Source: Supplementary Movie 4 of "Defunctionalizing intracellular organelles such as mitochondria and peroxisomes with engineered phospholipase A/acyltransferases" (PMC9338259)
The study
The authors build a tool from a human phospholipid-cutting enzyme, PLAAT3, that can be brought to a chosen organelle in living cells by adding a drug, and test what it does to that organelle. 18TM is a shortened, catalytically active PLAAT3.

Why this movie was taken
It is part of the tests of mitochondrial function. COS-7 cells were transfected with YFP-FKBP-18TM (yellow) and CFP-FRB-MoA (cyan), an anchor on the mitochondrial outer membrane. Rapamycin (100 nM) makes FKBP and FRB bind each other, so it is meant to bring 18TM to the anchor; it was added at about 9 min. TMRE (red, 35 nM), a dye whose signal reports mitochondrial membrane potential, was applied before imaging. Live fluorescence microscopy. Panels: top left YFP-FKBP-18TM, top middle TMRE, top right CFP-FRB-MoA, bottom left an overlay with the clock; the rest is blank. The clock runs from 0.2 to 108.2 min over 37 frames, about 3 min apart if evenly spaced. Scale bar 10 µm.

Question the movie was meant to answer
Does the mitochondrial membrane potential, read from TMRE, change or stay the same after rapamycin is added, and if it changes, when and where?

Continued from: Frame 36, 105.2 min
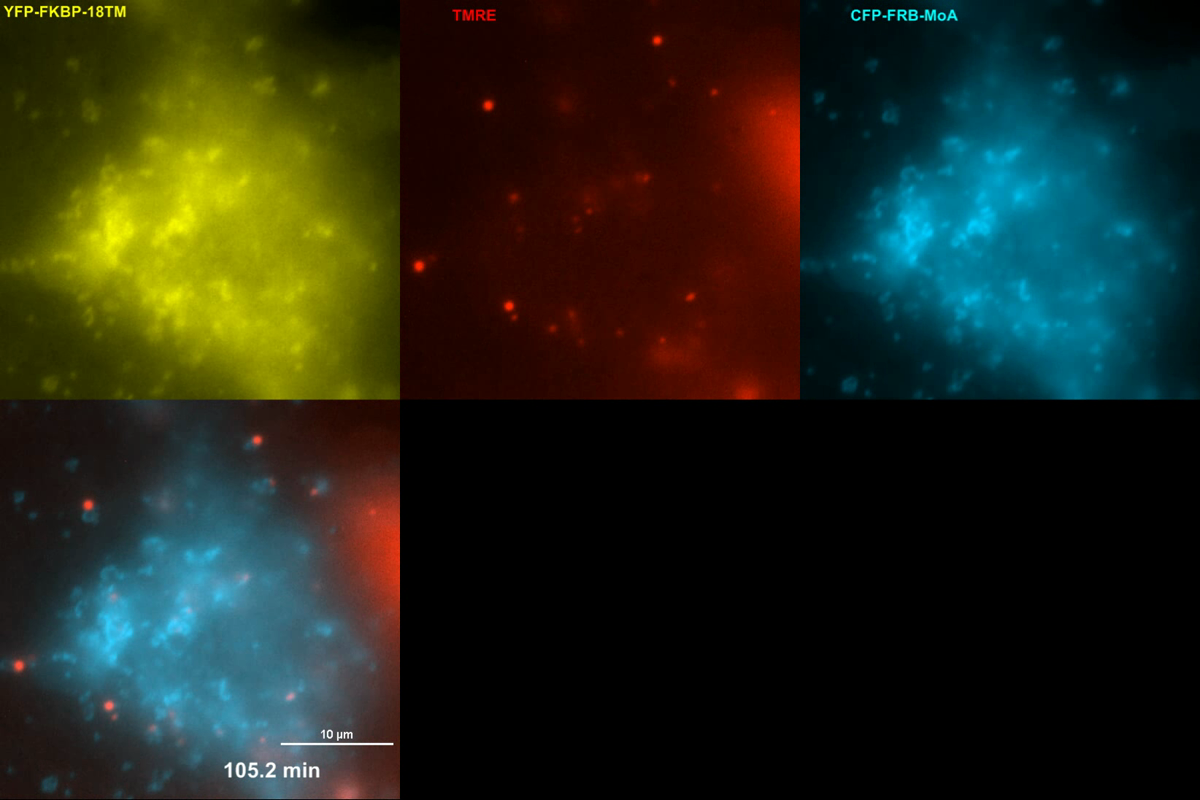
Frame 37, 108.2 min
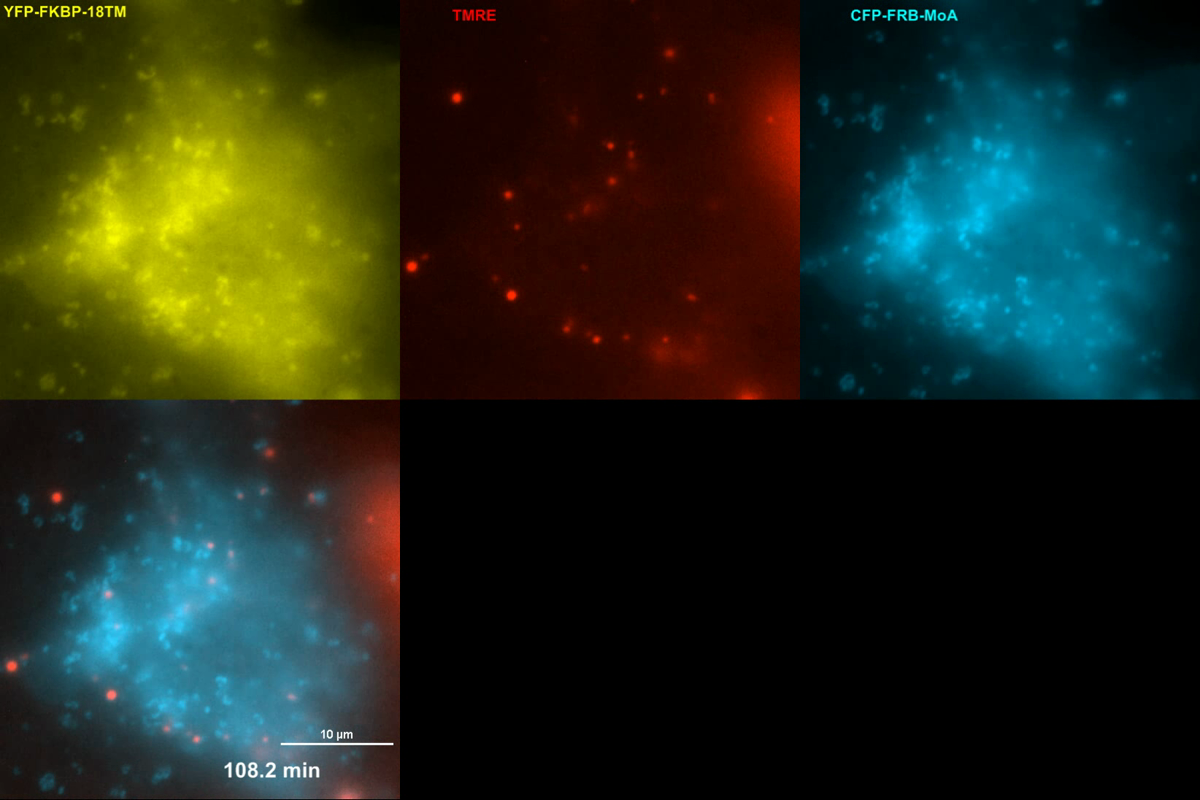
Mitochondria in the 18TM-bearing cell stay mostly depolarised over these last three minutes, with neither a recovery nor a further clear loss. A few more small TMRE beads show in the upper perinuclear cluster than at 105 min, but they are scattered points among many unlit anchor-marked fragments, so movement or a focus shift explains them better than repolarisation. Bright isolated beads persist and shift position. They keep a weak anchor signal and a clear 18TM signal, so they are probably surviving mitochondria of this cell.

More rings and curls carrying anchor and 18TM now resolve in the upper periphery, nearly all without TMRE. Their apparent scarcity at 105 min was therefore probably focus or movement, not clearance.

The neighbouring cell keeps its TMRE glow. Overall, membrane potential outlasts 18TM's arrival and the start of fragmentation, then fails fragment by fragment. About half of the peripheral fragments have lost it by 45 min and about half of the perinuclear ones by 75 min, with the upper perinuclear cluster going last, mainly by about 100 min. Outer membranes remain; how 18TM causes the loss is not shown.

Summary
Mitochondria pump protons across their inner membrane, and the resulting voltage draws TMRE into the matrix. Here rapamycin, added at about 9 min, tethers the phospholipase 18TM to an anchor on their outer membrane. Before that, mitochondria form an energised tubular network while 18TM is diffuse. 18TM begins to follow the anchor weakly at about 12–15 min, is distinct on peripheral mitochondria by 21 min and clearer by 30 min, although a diffuse pool remains. From about 18 min TMRE gathers into swellings and beads along peripheral tubules, at first within an outer membrane that still looks continuous. The tubules then break into short pieces, and perinuclear ones follow between about 33 and 45 min. TMRE is missing from some peripheral fragments by 27–30 min, but most loss comes between about 40 and 100 min, fragment by fragment, from the periphery to one last perinuclear cluster. At 108 min rings and curls still carry anchor and 18TM, mostly without TMRE, so the outer membrane outlasts the voltage. Released lysophospholipids and fatty acids could make the inner membrane leaky, or it could tear. In a companion movie a matrix protein also leaves 18TM-bearing mitochondria, which supports inner-membrane failure, but neither movie shows the mechanism.

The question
Membrane potential falls after rapamycin, late and unevenly. TMRE is present on nearly all anchor-marked mitochondria through 24 min. In the periphery it remains on about 85% of them at 30 min, half at 45 min and under a quarter at 60 min. Around the nucleus it remains on about 85% at 45 min, two thirds at 60 min, half at 75 min, a third at 90 min and under a fifth from about 99 min. For this one cell the movie answers when and where clearly. Anchor and 18TM persist on mitochondria without dye, and polarised beads sit beside depolarised ones at 60 min, so focus or bleaching cannot explain the whole loss. Display brightness seems to be fitted to each time point, so only comparisons within an image are safe: the cell's TMRE matches its neighbour's (about 0.9–1.2 times) until about 54 min, then drops to under 0.4 of it from 90 min. The neighbour has little anchor but is blurred. The cause is answered only partly. Companion movies show lipase-dead enzyme leaving mitochondrial shape and a matrix marker intact, but there is no TMRE recording with dead enzyme here.

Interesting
First, fragmentation precedes most depolarisation, and TMRE beads form inside a continuous-looking outer membrane before it parts. Lipid cleavage may reshape mitochondria directly, rather than fragmentation following voltage loss. The order is fairly certain, the cause is not. Active and inactive 18TM in cells lacking the fission protein Drp1, with TMRE, would test whether normal fission is needed.

Second, some round beads stay brightly polarised to the end. Their anchor signal is weak but real and they also carry 18TM, so they probably belong to this cell. They may have received less enzyme, but their 18TM is not clearly low; they may instead be matrix still sealed by its inner membrane with little outer membrane around it. I am only moderately confident. A matrix marker, single-bead tracking and a final uncoupler such as FCCP would decide.

Third, rings and curls appear before much of the depolarisation, some around a TMRE bead, and persist without evident clearance for tens of minutes. Many are probably rounded mitochondria outlined by the outer-membrane anchor, since a companion 18TM movie shows round swellings forming along tubules; in uncoupled cells, apparent rings were mostly indented spheroids (PMC5762872). The shapes are clear, their meaning is partly a guess. Electron microscopy or super-resolution with matrix and inner-membrane markers would distinguish these, and Parkin (if expressed) and LC3 reporters would test for mitophagy.

